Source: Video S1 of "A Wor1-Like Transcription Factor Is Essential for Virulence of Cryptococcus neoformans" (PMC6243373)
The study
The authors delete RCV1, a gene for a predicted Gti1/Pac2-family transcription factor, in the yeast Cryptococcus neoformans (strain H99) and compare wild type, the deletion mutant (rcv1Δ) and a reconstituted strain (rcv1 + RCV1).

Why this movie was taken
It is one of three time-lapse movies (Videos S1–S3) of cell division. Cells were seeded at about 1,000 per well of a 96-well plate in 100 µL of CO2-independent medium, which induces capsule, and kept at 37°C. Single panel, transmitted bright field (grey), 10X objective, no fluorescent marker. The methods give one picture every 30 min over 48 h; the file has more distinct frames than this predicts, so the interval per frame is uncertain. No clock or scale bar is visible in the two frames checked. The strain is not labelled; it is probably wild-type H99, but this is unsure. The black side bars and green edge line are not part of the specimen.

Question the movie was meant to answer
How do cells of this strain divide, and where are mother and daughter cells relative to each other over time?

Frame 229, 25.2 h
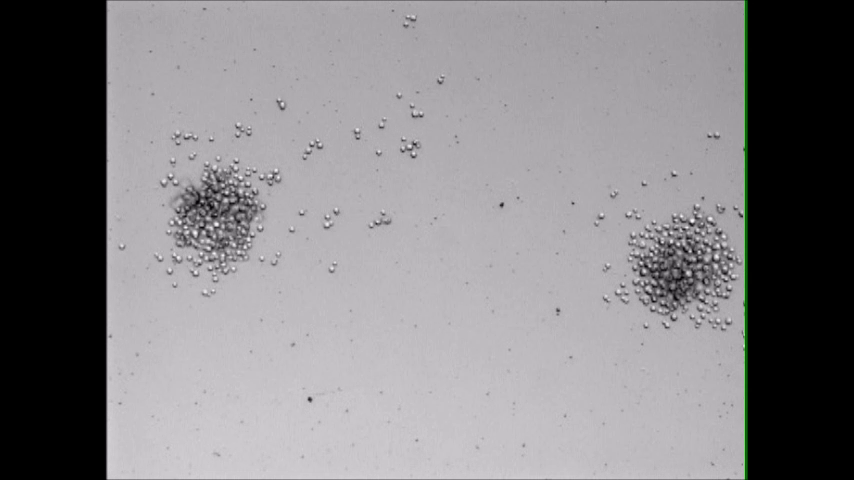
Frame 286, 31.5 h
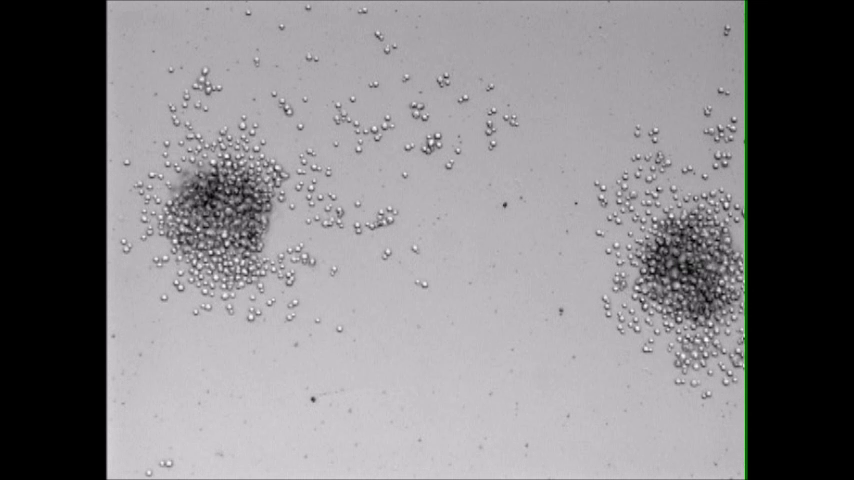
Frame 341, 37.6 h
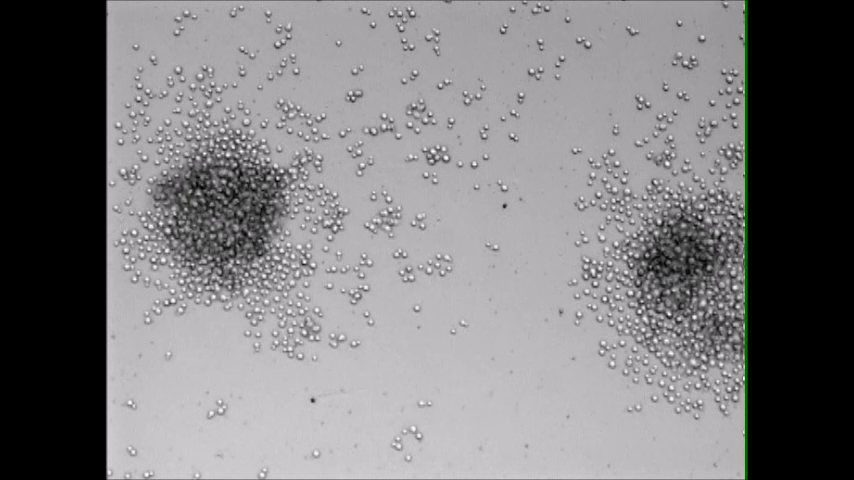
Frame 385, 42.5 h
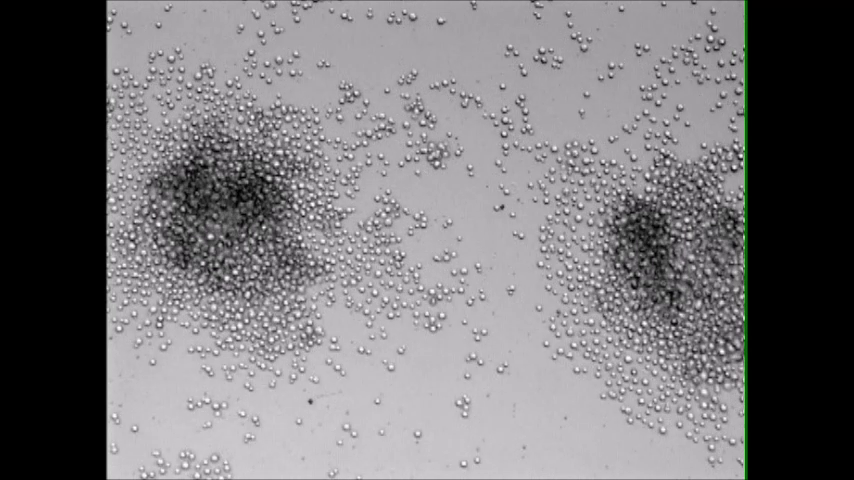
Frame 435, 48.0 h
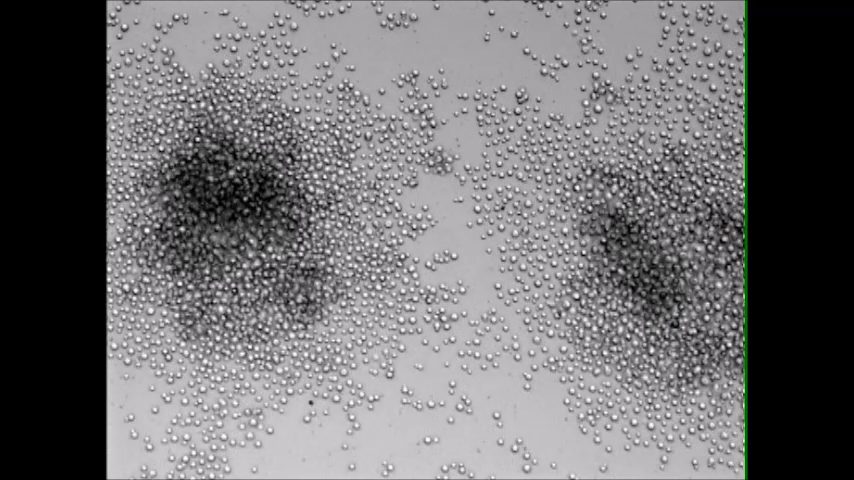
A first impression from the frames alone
A settled clump seems to hold one site for about 27 h yet ends with under 20 bodies. Seen: a pair or small group sits at nearly this site from about 20.6 h, and a clump is there in every later sheet frame. It opens into an arc at 44 to 45 h, closes by about 47 h and has about 17 visible bodies. Inference: if it is one lineage, it gained only about three doublings in 27 h, against roughly nine expected at the early 3 h pace. Either it divides slowly, it exports most daughters while a sticky core stays, or it swaps members with its surroundings. The export case would be the most interesting: a fixed source that sheds cells. Continuity between sheet frames is likely but was not followed cell by cell.

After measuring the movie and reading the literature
One small yeast clump persists like its neighbours
Three small yeast groups that settled between two colonies all stayed occupied to the last count and all gained cells, so the one picked out as strange behaves like its two neighbours, although its late losses could not be counted.

Cryptococcus daughters usually separate from their mothers and, in still culture, drift and settle elsewhere. Is one small settled clump a slow divider, or a sticky core that exports daughters?

What could not be settled comes first. After about frame 300 cells overlap and pass too closely to count exits, so nobody can say from this movie how many daughters the clump lost. Nor was any cause tested. My late counts are also weak: at frame 416 the clump's disc holds about 11 bodies, but a random disc among the crowd holds up to 15.

What is seen is simple. Three bodies drift in and settle by frame 182, and the site is occupied in 78 of 78 pictures from 203. It is not truly fixed; the centre ends about 32 px away. By eye it has 15-17 bodies at the end, and it does open and close late.

The fairest comparison is with the other two trios that settled nearby. All 3 of 3 stay occupied throughout, and hold 9, 10 and 10 bodies at 416; five of six sites that started with one or two cells were empty at times, so emptying would have been seen. Over about 182-248, counting cells that left, this clump went from 3 to 7, its sister from 3 to 5, and the third from 3 to about 7. Two of the clump's roughly four new cells ended outside it. On these small numbers it is neither slow nor special.

The expected nine doublings were also too many, because visible growth slowed across the field, from 22-26 frames per doubling early to 71-75 late. Hidden stacked cells exaggerate that slowing, but the paper's shaken growth curve flattens too.

Some measurements go the other way. The clump's net count doubles half as fast as the field's, and the zone between the colonies gains cells faster than the clump does (29.6 frames per doubling). Saturated discs and cells drifting in can account for part of this, but I could not separate them, so slow division stays possible.

The paper already says that wild-type cells detach and often drift away, and another group describes clusters that grow, release cells and start again (PMC5742216). In Video_3 one followed clump persisted but grew much larger; in Video_2, apparently the mutant, small groups merged. Most likely this is an ordinary settled group; the puzzle came largely from its yardstick.

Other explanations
1) Slow-dividing clump. For: (a)-(c) above; one cell showed no clear bud over 182-248. Against: 3 to 7 in that time, equal to or above the other 2 trios. Not testable after about 300. Likelihood 0.1.
2) Special sticky core that exports daughters. For: 2 of about 4 early new bodies end outside it; its bodies stay put more often than ring bodies (medians 0.86 v 0.67, noisy). Against: 1 of the 2 other trios also loses a cell early and both persist; the paper describes shedding as general. Likelihood 0.06.
3) Site emptied and refilled. Against: 0 of 78 pictures empty; gradual exchange remains likely late, complete turnover about 0.05. By contrast 5 of 9 sites at 203, all starting with 1-2 cells, are empty at times, so the test can see emptying.
4) Artefact. Repeated frames are handled; drift is about 5 px. Likelihood 0.04.

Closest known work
PMC6243373 (source, opened in passages): same movie; reports detachment and drifting. Differs: no fate or count of a small settled group.
PMC5742216 (opened in passages), the nearest other paper: time-lapse of C. neoformans B3501 clusters that proliferate and release microcolonies or single cells, which may start again. Differs: strain, medium, washed biofilm.
PMC7957021 (opened in passages): new buds likely arise where a daughter was released. Differs: no group fate.
PMC4478440 (opened in passages): antibody traps daughters; an imposed defect.
Left as new: only the count of three settled groups in one field.

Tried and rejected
Linked-component tracking jumped to the sister group after about 300; dropped. The low-threshold detector marked halos as cells; replaced. All three higher thresholds give the 3 bodies seen at 200, but the strictest gives 2 at 236 where about 5 are seen. I withdraw my first estimate that departures fill a gap of 1.5-2 doublings: the random-disc control shows that the late disc count saturates. Most of the 38 sites started at 272 overlap one another by the end and are not independent, so only the trios are used. Strain of each movie is inferred from look and order.

